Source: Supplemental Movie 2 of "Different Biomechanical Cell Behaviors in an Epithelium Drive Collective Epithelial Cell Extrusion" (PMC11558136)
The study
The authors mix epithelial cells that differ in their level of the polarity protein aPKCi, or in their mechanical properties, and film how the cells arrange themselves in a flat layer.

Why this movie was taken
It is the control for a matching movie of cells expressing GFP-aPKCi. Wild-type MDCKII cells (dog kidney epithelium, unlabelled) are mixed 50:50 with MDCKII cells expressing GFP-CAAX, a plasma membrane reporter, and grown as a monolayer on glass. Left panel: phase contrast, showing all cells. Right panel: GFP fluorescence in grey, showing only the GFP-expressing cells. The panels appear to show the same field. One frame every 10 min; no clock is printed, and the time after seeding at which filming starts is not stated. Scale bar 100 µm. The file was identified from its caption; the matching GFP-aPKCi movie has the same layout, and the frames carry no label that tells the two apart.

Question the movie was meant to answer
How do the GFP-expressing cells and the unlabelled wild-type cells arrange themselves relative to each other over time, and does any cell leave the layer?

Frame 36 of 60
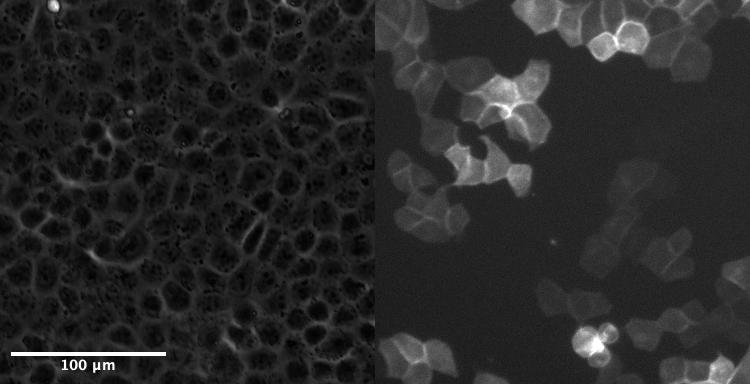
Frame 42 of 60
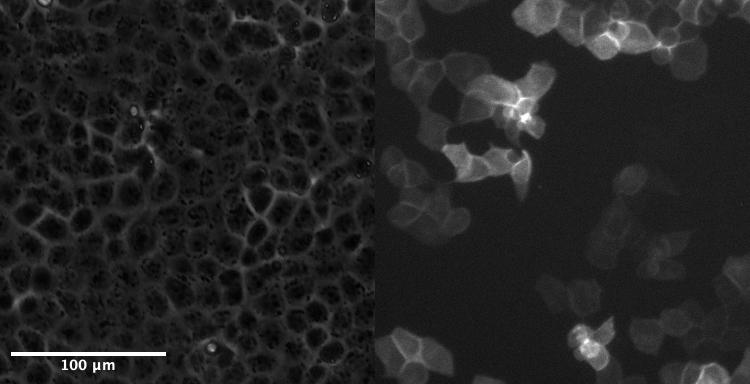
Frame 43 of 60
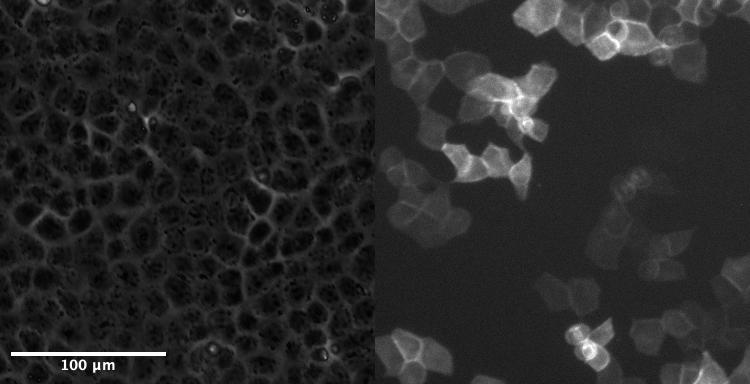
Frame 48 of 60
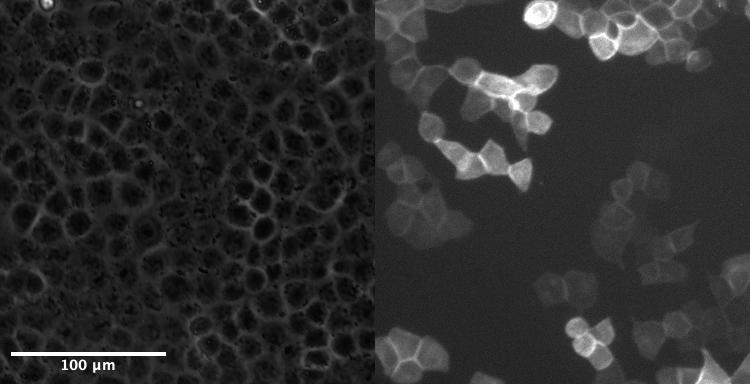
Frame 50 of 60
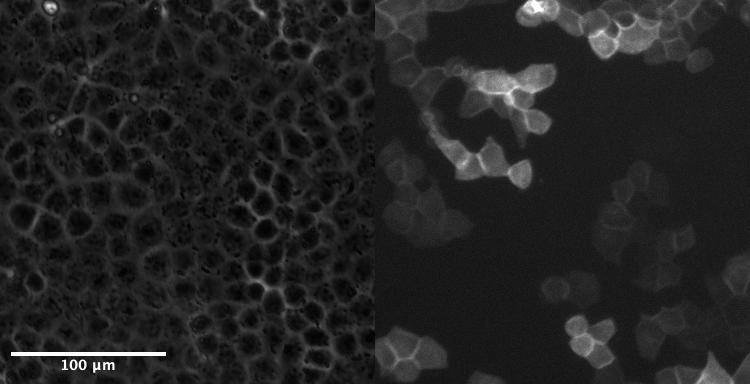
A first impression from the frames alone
A daughter of an abnormally long mitosis is later the labelled cell that becomes a refractile body. Seen: one GFP cell stays a sphere for about 100 min, while most other dividing cells here are round for 10-30 min. It then divides and four bordered cells are present by frame 48. In frames 52-55 one of its daughters shrinks to a compact GFP body under a refractile body, and three cells remain. Known: in other cells a prolonged mitosis can mark daughters for p53-dependent arrest. Inference: mitotic timing may help choose which cell leaves a control monolayer, without any polarity or mechanical difference. Crowding, mis-segregation or GFP phototoxicity could also explain it. The cluster already had petal-like, tapered cells before the loss (about frames 44-51), so the tapering alone does not prove that neighbours were closing beneath the cell.

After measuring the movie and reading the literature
Slow-dividing control cell yields a daughter that dies
In the control movie one labelled kidney cell stayed rounded for division about four to five times longer than 24 others, and about 100 minutes after it split one of its two daughters shrank into a bright, dying-looking body, but this single case does not show that the slow division caused the loss.

What cannot be shown comes first. Linking slow division to cell loss needs many lineages, DNA and caspase markers, z-sections and a controlled delay. This movie has one long mitosis, and neither of the two other movies opened could test the link.

The observation itself holds. In a bright GFP-CAAX pair near the lower edge, one cell rounds at frame 31, stays spherical to 40, elongates at 41 and splits at 42. That is 100-110 min, 1 case among 25 labelled divisions; the other 24 were round for 20-30 min. Its touching neighbour was round only at 33-34. A circle-edge score agrees, though it depends on brightness and is weak for dim cells.

One of the two daughters re-spreads by frames 44-46, then in frame 52 its whole outline turns refractile, and by 54 it is a compact bright body with condensed GFP. It stays there to frame 60. The sister remains. This looks like apoptosis, but apoptosis and departure from the layer are untested.

Does the delay explain the loss? In 18 ordinary divisions with adequate follow-up, none of about 36 daughters became a whole-cell refractile body. Against 1 of 2 this gives p = 0.053, chosen after the fact. Two findings weaken it. An unlabelled cell, unrounded for 16 frames, was lost too. And a division of ordinary length at frame 29 left a small GFP-positive bead that stayed refractile to about frame 57. I read it as a fragment; if it is a lost cell, p is 0.10.

The most economical account is a single mitosis that was both slow and faulty, at about even odds with coincidence. A p53 timer is unlikely: delays of 60-150 min are reported to lengthen G1 in RPE1 cells, not to arrest them, and death came early. Delayed mitosis leading to daughter arrest or death is already known in RPE1 cells and mouse epidermis, and MDCK cells that cannot round are more apoptotic. In zebrafish surface epithelium mitotic defects and delays did not cause extrusion. What is left as new is one spontaneous MDCK example.

The paper says GFP-CAAX cells were not extruded, yet its Fig 1A shows this body unmarked at 58 h. At least one labelled control cell condenses within these 10 h. This does not overturn the contrast with aPKCi cells: Movie 1 shows 5-18 large refractile bodies per sampled frame over 60 frames, against 0-2 here.

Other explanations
1. Coincidence with background loss, about 0.4. For: an unlabelled cell, unrounded in frames 1-16, turns refractile at 17, and an ordinary division sheds a refractile GFP piece. Against: 0 of about 36 whole-cell losses after ordinary divisions.
The rest are possible mechanisms and may overlap.
2. p53/USP28/53BP1 stopwatch, about 0.07. For: the delay lies in the known extended range. Against: in RPE1, 60-150 min lengthens G1 and lasting arrest needs more than 150 min; death at 100 min is early; the sister lives. p53 status in these cells is untested.
3. Crowding or impaired rounding, about 0.15. For: a touching cell is in mitosis at 33-35; PMC4696517 links impaired rounding in MDCK to apoptosis. Against: the target rounds fully.
4. Tilted division lifting this daughter, about 0.15. For: at 42-43 it is a small bright sphere with a refractile spot and a dim skirt. Against: it re-spreads by 44-46, and bright spots appear at other cleavages. No z data.
5. GFP phototoxicity, about 0.1: this is a bright cell; other bright cells divide in 20-30 min; light dose unknown.
6. Debris or lineage swap, below 0.05: outline and GFP change together.

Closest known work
Nearest: PMC4946878 (opened): centrosome loss lengthens RPE1 mitosis from about 30 to about 100 min with 53BP1/USP28/p53-dependent G1 arrest. Same size of delay; outcome arrest, not loss from a layer.
PMC12550545 (opened, review): daughters of delayed mitoses arrest and eventually die; slower than here.
PMC8163813 (opened): centriole loss in mouse epidermis, prolonged mitosis and p53-dependent cell death. An epithelium, but genetically induced.
PMC4696517 (opened): MDCK cells unable to round or escape confinement are more apoptotic. Same cell type; the target here did round.
PMC6030118 (opened): centrosome aberrations bias dying MDCK cells to basal extrusion from cysts. Induced, not spontaneous.
PMC6224566 (opened): extrusion of Src cells is tied to mitotic entry; counter-case, mitotic defects and delays alone caused no extrusion in zebrafish EVL within the experiments.
Left as new: one spontaneous example in an untreated MDCK control layer, with one daughter lost within about 100 min.

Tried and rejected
My earlier figure of 0 of 44 daughters (p = 0.043) is withdrawn: it relied on a whole-field detector, included edge cells, and did not consider the GFP bead left by the frame 29 division. I had also called that division ordinary evidence for a harmless cleavage spot; it in fact left a persistent bead. Other cleavages do show transient bright spots. Debris and lineage swap: rejected. Long mitosis as the general cause of loss here: not supported, the unlabelled lost cell did not round in frames 1-16. Watershed areas: failed. Summed cluster GFP: unreliable. Movies 1 and 11: not usable for the test.

